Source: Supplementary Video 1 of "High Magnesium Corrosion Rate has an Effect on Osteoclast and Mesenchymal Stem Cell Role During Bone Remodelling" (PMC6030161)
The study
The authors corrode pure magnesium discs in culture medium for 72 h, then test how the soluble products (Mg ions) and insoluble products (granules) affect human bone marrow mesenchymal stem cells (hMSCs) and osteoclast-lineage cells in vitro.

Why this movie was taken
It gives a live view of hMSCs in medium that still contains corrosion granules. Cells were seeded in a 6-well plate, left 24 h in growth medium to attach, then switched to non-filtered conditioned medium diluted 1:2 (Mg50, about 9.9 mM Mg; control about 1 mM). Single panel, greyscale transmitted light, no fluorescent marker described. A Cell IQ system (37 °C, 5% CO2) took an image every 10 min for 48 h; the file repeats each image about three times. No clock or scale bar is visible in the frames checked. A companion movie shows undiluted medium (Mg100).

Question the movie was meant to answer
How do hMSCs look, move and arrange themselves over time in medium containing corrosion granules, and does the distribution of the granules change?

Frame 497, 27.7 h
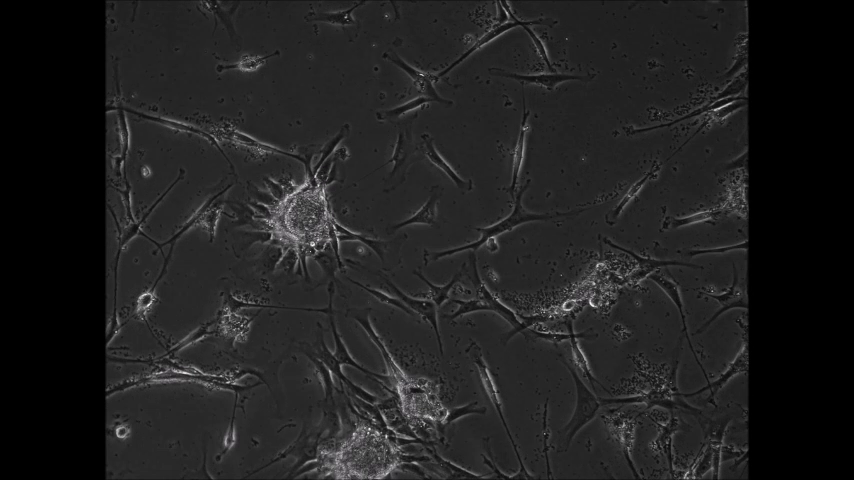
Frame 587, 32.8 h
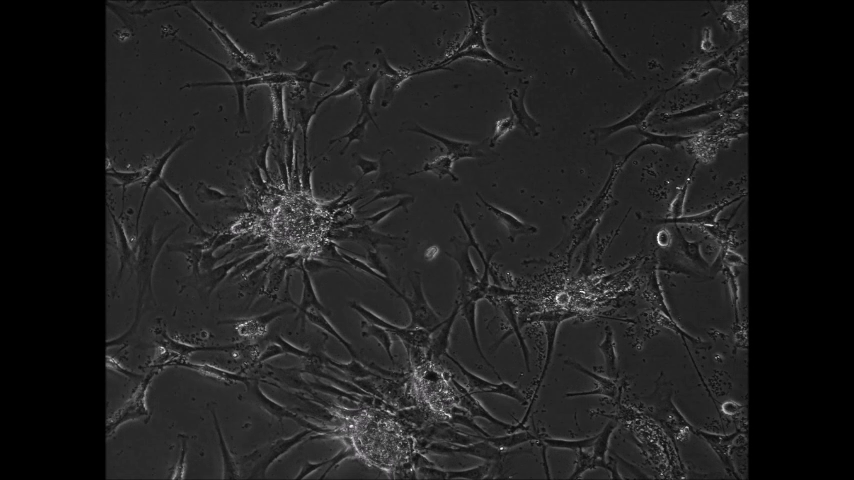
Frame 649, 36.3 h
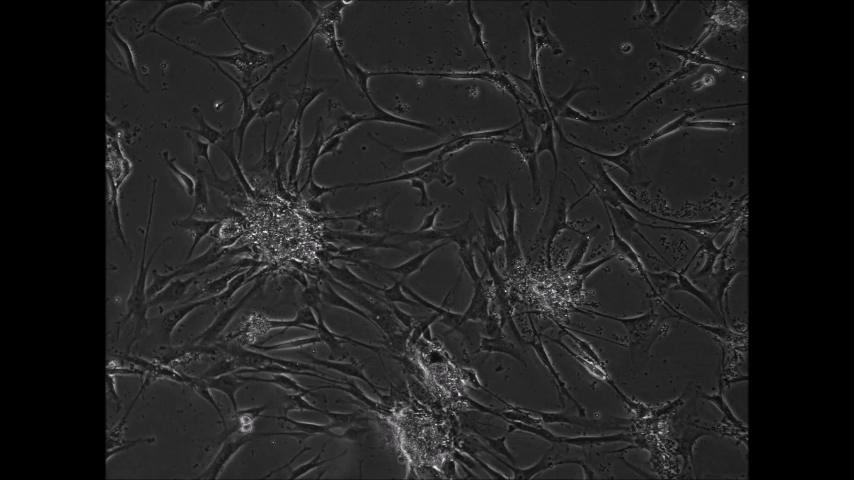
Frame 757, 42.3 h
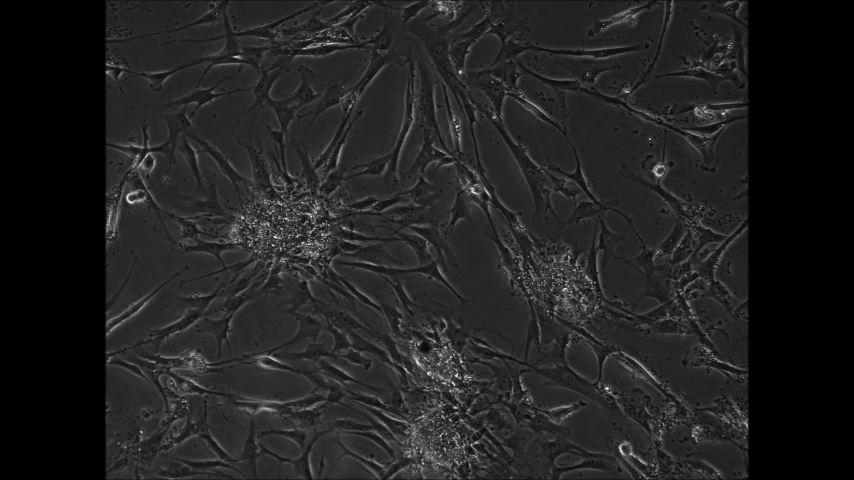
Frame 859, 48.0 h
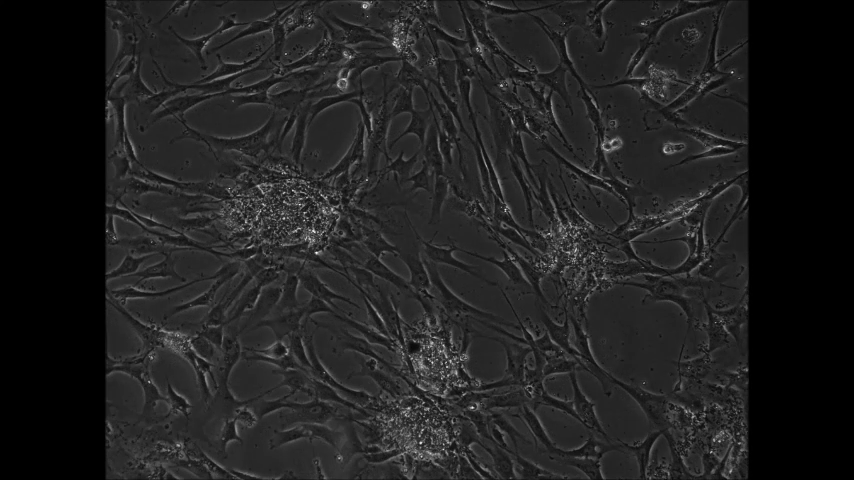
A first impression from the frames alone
Granule heaps act as centres of star-shaped cell order that persists near confluence. Seen: spindles point toward heaps at 32.8-48.0 h, aligned bundles join the compact clump to the lower heaps by 35-36 h, and a fan converges on a heap at the upper edge by 42-45 h. Established knowledge: dense spindle cells behave like nematics in which half-integer defects are usual and full asters tend to be unstable unless pinned. Inference: heaps may pin aster defects and set the alignment of the whole sheet, so debris would pattern tissue mechanically. Simple outgrowth from a reservoir would also start radial.

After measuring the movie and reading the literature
Cells radiate from one spreading clump
In one dish of bone marrow stem cells with magnesium debris, one of four followed clumps stayed the centre of a star of spindle cells for about 15 hours, probably because that clump flattened and cells spread out of it; that debris fixes the pattern is untested and not supported.

First, what could not be tested. No granule-free or inert-granule movie, no heap removal and no cell marker are available, so neither pinning by debris nor the cell content of any clump can be proved here. 

Bone marrow stem cells in half-strength, granule-laden magnesium medium gather granules into heaps in the first hours. Do these heaps then act as fixed centres of star-shaped order for the sheet? 

One of four tracked heaps did hold a star. Around the compact clump, cells were radially ordered above chance in 12 of 12 sampled frames from 32 to 47 h (S 0.54-0.85), after none before about 23 h. The two lower heaps passed in 4 of 12 frames each and the central patch in 2 of 12. The upper fan is real but cut by the image edge, and first converged on a granule-poor spot. Short-lived stars also formed away from large heaps. In undiluted medium, with many heaps but few cells, no lasting star was seen (0 of 1 other movies). 

The clump's history suggests why it has a star. It starts as a bright, round body; from about 22-25 h processes and then cells appear all round its rim, and its centre dims by half, as a flattening body would. Image motion around it was outward in 18 of 21 steps from frame 601, stopping near the end, when order fell from 0.81 to 0.46. Stem-cell spheroids on plastic are known to spread this way (PMC11942067). 

The fit is not clean. Outflow was absent in 5 of 8 steps at 28-33 h, when order rose, and present in 9 of 9 steps at 17-22 h, when there was none. Flow and order did not correlate (r = -0.14), and mean flow was no larger than the spread of random points. Tension between cell-rich heaps, visible as joining bundles, may therefore contribute; no force was measured. I put outgrowth at about 65%. 

Pinning of a defect is not supported. Ring charge was +1 in 8 of 24 frames and +1/2 in 12, order reached about 120 px, not the whole sheet, and it was falling at the end. For pinning: the star stayed near the clump and outlasted the outflow by about 3 h. 

The paper shows this field in Fig. 4E-G and reports migration to granules and aggregation. Late motion around this one clump was outward or absent, not inward, which is a small addition.

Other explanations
1. Debris heap pins a +1 defect and sets alignment of the whole sheet (about 8%). Decisive tests (heap removal, inert granules, granule-free sheet) not possible here. For: the aster stays near the clump in 24 of 24 frames within the 70 px search, and outlasts outflow by about 3 h. Against: 3 of 4 heaps lack sustained order; range about 120 px; charge +1/2 more often than +1; order was falling at the end; gaps in the sheet at 48 h. 
2. Contractile tension between cell-rich heaps (about 18% as main cause). For: joining bundles, lower heaps drawing together, order rising without outflow at 500-600. Against: radial cells also point where no partner heap is in view; no force data. 
3. Inward migration to granules, the authors' reading, as cause of the star (about 7%). For: granules are gathered early; flow was not outward at 500-600. Against: 18 of 21 later steps are outward. 
4. Artefact (about 2%). Repeated images cannot create radial order; after flattening, heap texture may enter the 35-60 px ring, so the 60-90 px ring is used for the counts.

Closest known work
Nearest: PMC11942067 (opened, passages): endometrial MSC spheroids attach to plastic or glass and spread as cells migrate out, measured as area at 24 h over area at 2 h. Same process; differs in cell source, clean preformed spheroids and no orientation analysis. What is left as new: a star of order around one granule-laden clump formed in debris, and late motion that is outward rather than inward. 
PMC6030161 (source, opened): same movie; migration to granules and aggregates only. 
PMC8478414 (opened, passages): confined fibroblast islands with radial boundary cells, attributed to condensation tendency and contractility, not to migration; mentions asters and mounds in confined myoblasts. Imposed confinement, no debris. 
PMC10372565 (opened, passages): ridges impose +1 defects on fibroblasts. 
PMC10019763 (opened, passages): myoblast sheets with +1/2 defects, integer defects under confinement. 
PMC10189430 (abstract only): MSC spheroid migration and fusion in hydrogels. 
PMC7612693 (Guillamat 2022): not in the open collection.

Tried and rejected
A first orientation script gave no output and was redone on a coarser grid. Single-step flow was too noisy to read alone, so it was binned with a null and a scaling control. Winding number is noisy and used only as support. Correlation of heap and aster position (0.54 and 0.39) was not taken as pinning because the search was limited to 70 px. My earlier wording that the lower heaps were 'often' above chance was too strong: it is 4 of 12 frames each at 60-90 px. Title and abstract searches for debris-organised cell asters found no matching paper; a limited search.

